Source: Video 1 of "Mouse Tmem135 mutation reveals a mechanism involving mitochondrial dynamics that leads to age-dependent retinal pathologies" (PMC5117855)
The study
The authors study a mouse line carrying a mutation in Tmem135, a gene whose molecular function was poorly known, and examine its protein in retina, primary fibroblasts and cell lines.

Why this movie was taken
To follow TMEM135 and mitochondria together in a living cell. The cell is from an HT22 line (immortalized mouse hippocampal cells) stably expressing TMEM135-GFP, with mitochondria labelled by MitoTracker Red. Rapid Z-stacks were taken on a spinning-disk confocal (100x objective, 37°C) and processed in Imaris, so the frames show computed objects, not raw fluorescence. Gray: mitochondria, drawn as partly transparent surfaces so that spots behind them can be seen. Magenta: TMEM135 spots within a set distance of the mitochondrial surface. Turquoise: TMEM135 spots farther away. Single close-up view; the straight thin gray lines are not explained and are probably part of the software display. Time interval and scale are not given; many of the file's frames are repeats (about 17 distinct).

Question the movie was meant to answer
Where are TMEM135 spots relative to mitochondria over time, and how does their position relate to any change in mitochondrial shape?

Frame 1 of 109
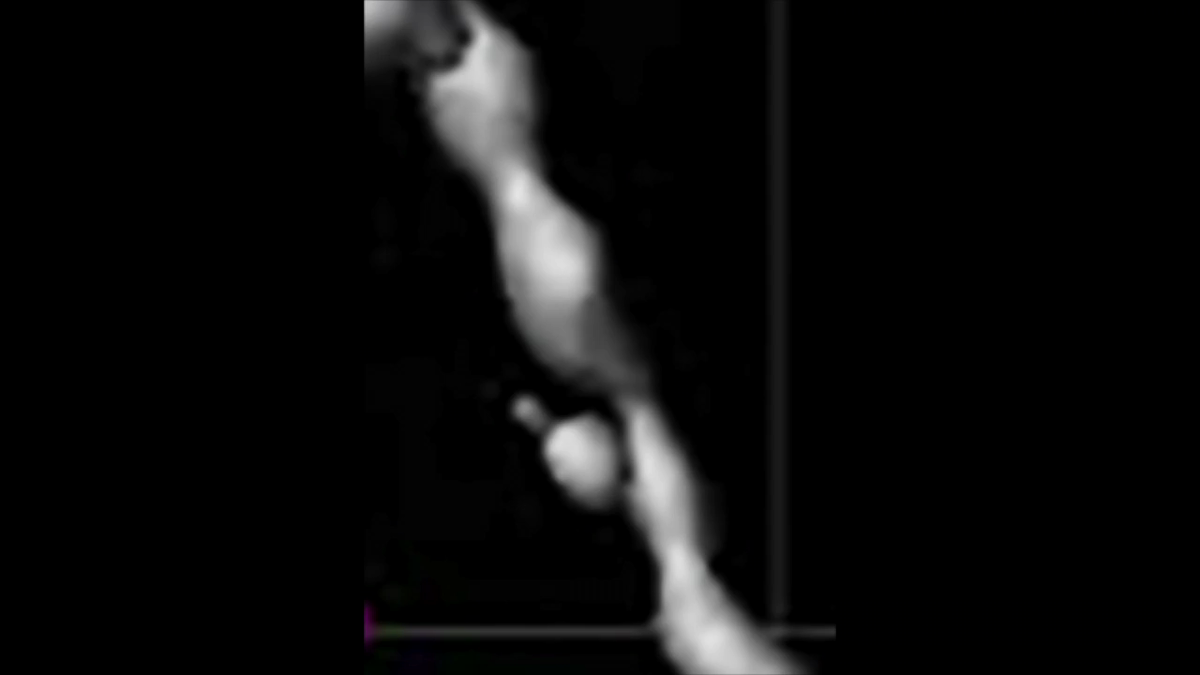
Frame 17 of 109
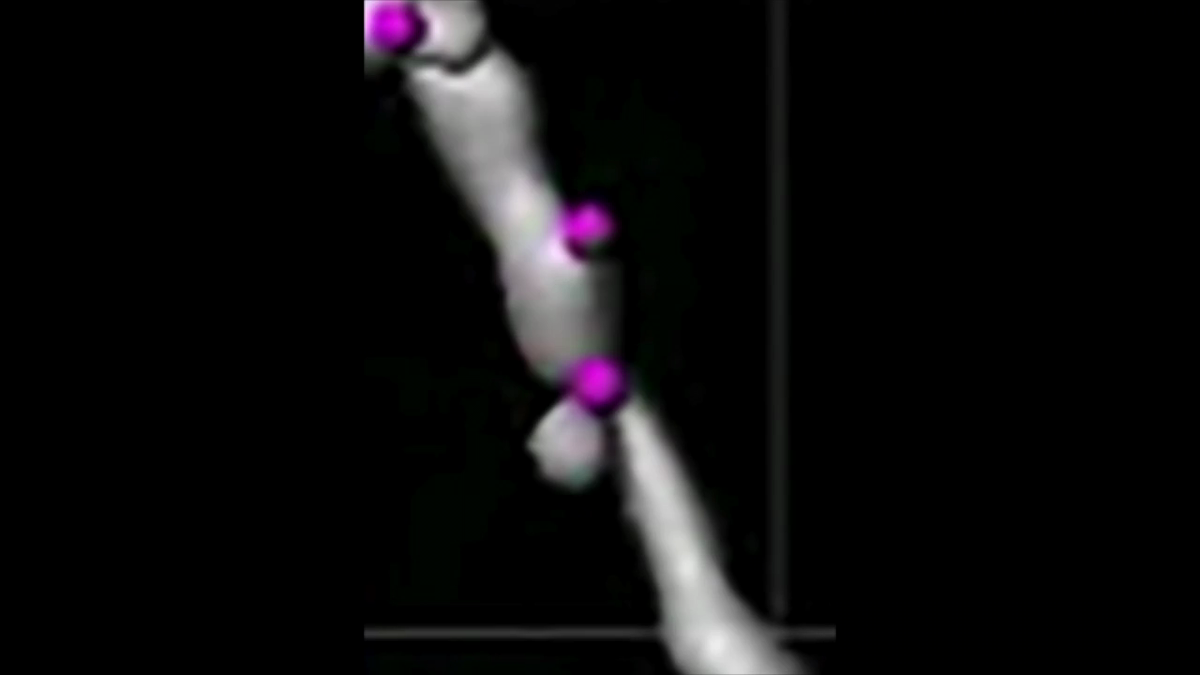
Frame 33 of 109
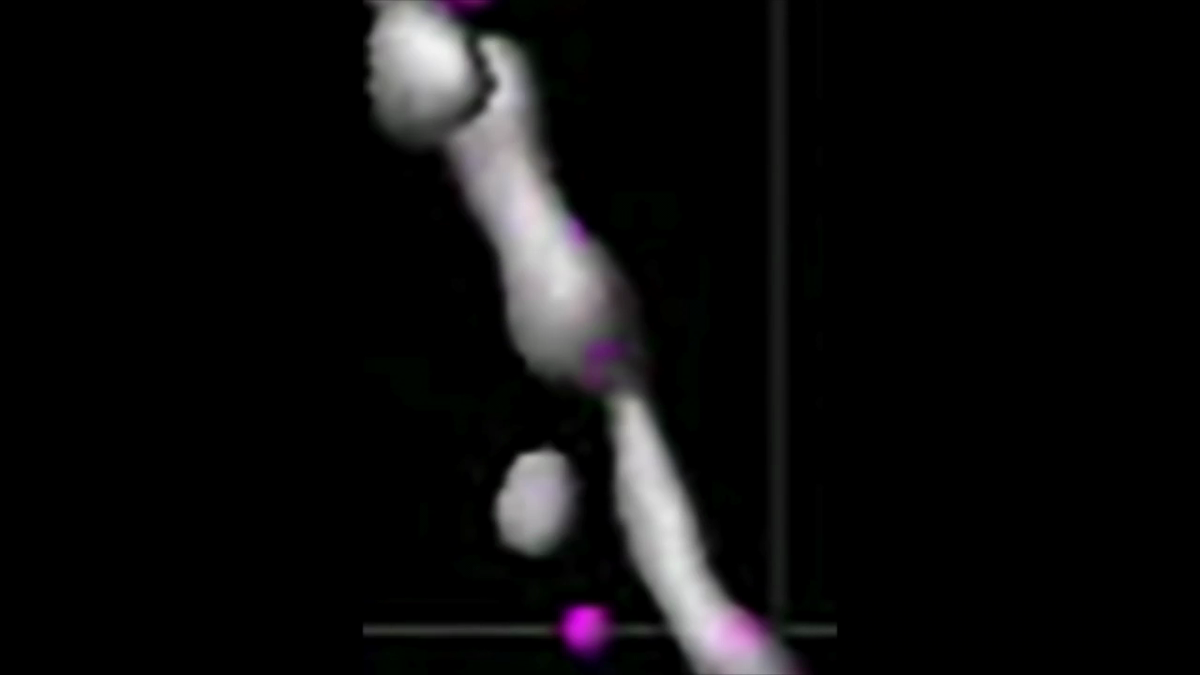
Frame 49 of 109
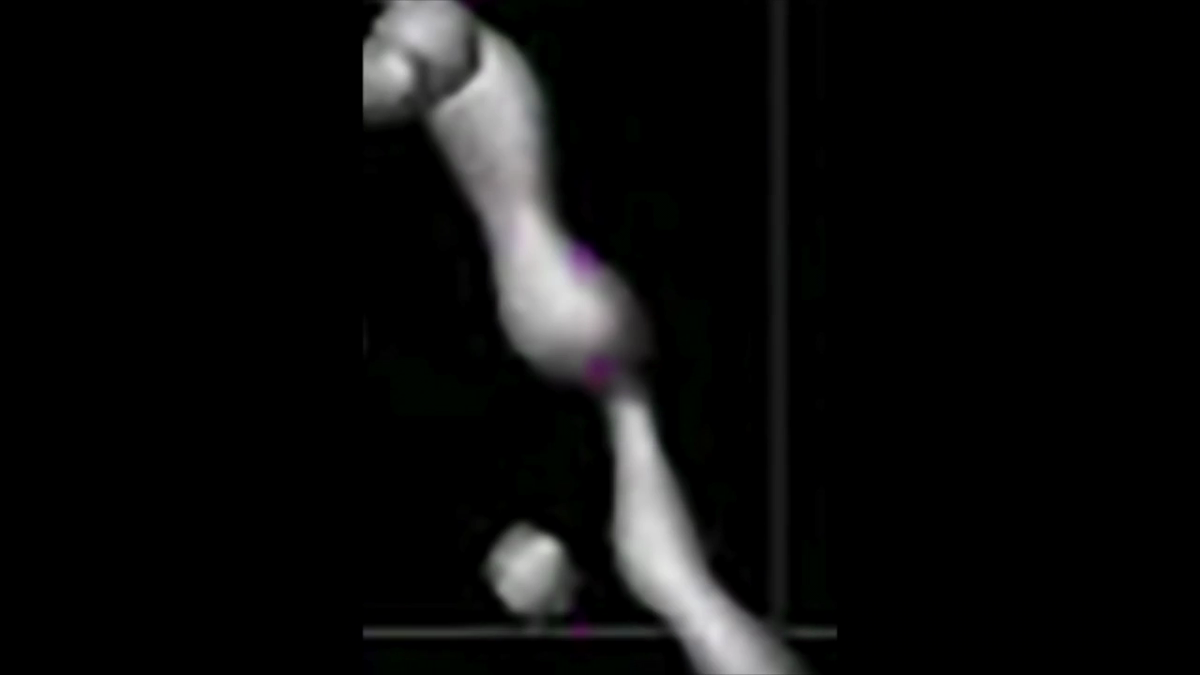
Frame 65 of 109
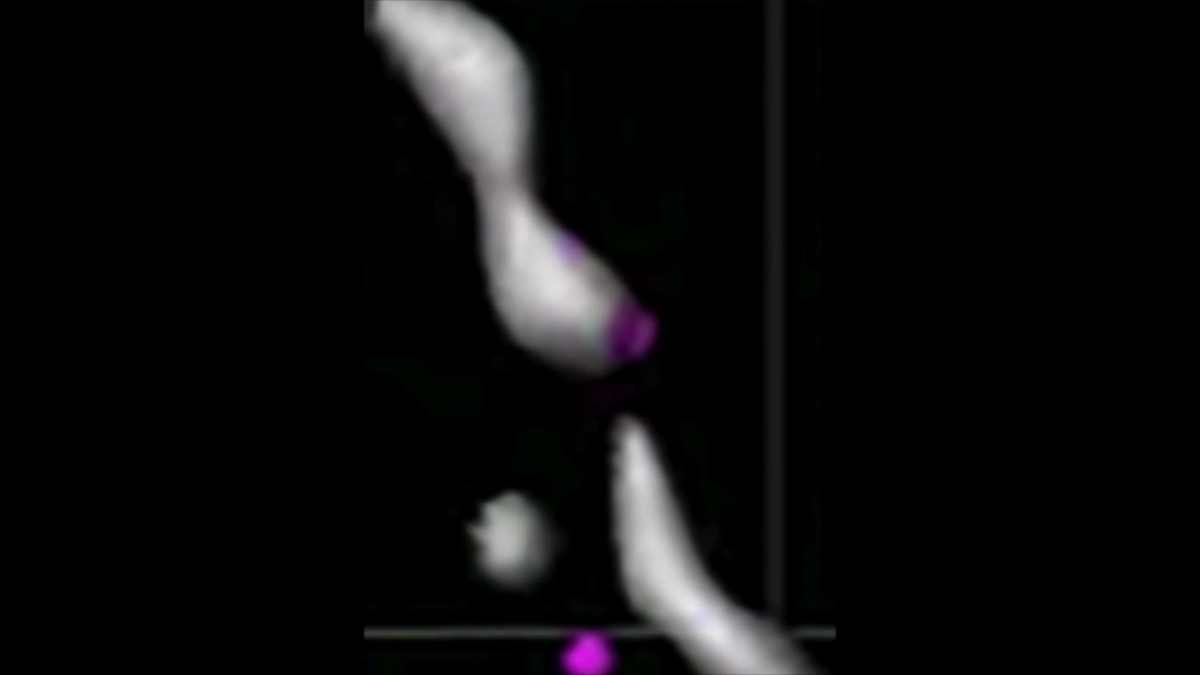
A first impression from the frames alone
The junction may be two abutting or overlapping mitochondria before the apparent division. Seen: surface brightness changes abruptly at the junction well before frame 65. In frames 33 to 60 the bright thin segment ends in a rounded top against the much dimmer lower end of the swollen segment. Inference: the dimness may be shading where the swollen end tilts in depth, but it could also mark two separate ends in contact. Then scission happened earlier, or there was never one organelle, and the step to frame 65 is untethering of two mitochondria. TMEM135 would then mark a mitochondrion-mitochondrion contact and not a scission neck. The notes treat continuity as established by the computed surface, which cannot show shared matrix.

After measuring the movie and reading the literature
Dim mitochondrial junction cannot prove one organelle
Just before one mitochondrion appears to split, the joint between its two halves is drawn dark; this is probably surface shading, and it cannot tell one necked organelle from two touching ones.

Whether this mitochondrion was one organelle before it appeared to divide cannot be settled here: the raw slices, a side view and matrix photoactivation are unavailable. Everything below concerns one event in one cell, at seven time points which Figure 5L labels 0 to 12 s.

The reader's description is right. A swollen and a thin segment look joined at 0-6 s and are apart from 8 s. While joined, the brightest path across the junction falls to 47-61 of 255, between ends of 171-218; after the break it is 0-5. A waist in the same mitochondrion stays at 119-160. The thin tip's brightness rise matches that of the free tip at 8 and 10 s, though not 12 s. At 2 s a TMEM135 spot covers the neck and the gray connection holds only to a threshold of 20, versus 35-55 at the other joined times.

The meaning of the dimness is less clear. Mitochondria are an Imaris computed surface, so I infer that gray mainly reports how the surface faces the viewer. In synthetic renderings with assumed blur and shape, one tube whose neck drops in depth gives a similarly dim bridge. So do two separate ends at a depth offset of 0.7 um, with a true gap of 0.29 um, at lower thresholds. The length of the dim stretch leans only weakly to one tube. The surface therefore cannot decide.

A neighbouring pair of surfaces offers a partial comparison. Their seam is about as dark as the junction, so darkness alone says nothing, but it is much sharper: 16-27 pixels wide against 71-118. That modestly favours a smooth neck. However, the seam is gone at 8 s and a dark edge returns at 10 s, so neighbour relations in this rendering change within one step. Video 2 has no comparable junction.

The paper reads the sequence as TMEM135 at a constriction where the mitochondrion later divided. I found no continuity test in the passages read. The nearest paper I opened, PMC3359327, compared reconstruction-based fission calls with photoactivated GFP and found agreement. Inner-compartment constriction before division is known (PMC5472732), and a fission role for TMEM135 through Drp1 has independent support (PMC10541902).

Judgement: shading explains the dimness (about 85%); one necked mitochondrion is moderately favoured (about 60%); two touching mitochondria remain possible (about 25%). What remains is a caution: this one rendered event does not by itself establish scission, or contact.

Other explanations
1. Two mitochondria abutting or overlapping, then moving apart (about 25%). For: end-like tip before the break; separate ends merge in the rendering; darkness comparable to the neighbouring seam; neighbour relations at upper left change within 2 s. Against: no sharp seam at the junction, though the seam may be a depth overlap and splitting settings are not reported in the passages read. Not excluded.
2. Inner compartment already divided while the outer membrane still joins the halves (about 10%). For: constriction of the inner compartment independent of the outer membrane is published (PMC5472732). Against: nothing specific; no outer-membrane marker, untestable here.
3. Thin tether persisting below threshold after 8 s (about 5% as the full account; it can coexist with one necked organelle). For: one-tube models are drawn separate at high threshold or with a long neck. Untestable here.
4. Compression, repeats or spot overlay cause the dimness: rejected for 0, 4 and 6 s, because dimness recurs at three distinct time points and is present with no spot at 0 s; overlay does affect 2 s and lowers the green value at 4 and 6 s.

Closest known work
PMC3359327 (nearest; opened by keyword): calls fission and fusion from 3D reconstructions and compares them with photoactivated GFP, reporting agreement. Same problem; differs in lacking TMEM135 and in validating its own pipeline. Their agreement counts mildly against distrusting reconstructions in general.
PMC5472732 (opened by keyword): inner-compartment constriction precedes division, independent of the outer membrane.
PMC10998583 (opened by keyword): thin tubule disconnects from a bulkier body, often at the junction; similar shape, no TMEM135.
PMC10541902 (opened by keyword): TMEM135 promotes fission through PKA and Drp1 phosphorylation, with peroxisomes; does not address this event.
PMC10993500 (opened by keyword): TMEM135 review; knockdown lowers lysosome-peroxisome contacts.
PMC10184899 (opened by keyword): event tracking depends on segmentation quality.
Left as new: only a specific caution about this one rendered event. Searches returned no paper placing TMEM135 at contacts between mitochondria, but they cover titles and abstracts only.

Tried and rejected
Threshold connectivity as proof of one organelle: separate ends also merge in the rendering. Darkness as a sign of a seam: the seam and junction are similarly dark. Seam as a definitive control: sharp at 0-6 s, absent at 8 s, softer later, and possibly only depth overlap. Dim-stretch length: one threshold, assumed geometry, movie values mostly outside both joined sets. Tip sharpness: matches free end at 8 and 10 s but not 12 s. Video 2: wrong scale. A first simulation run failed with an error and was rewritten.

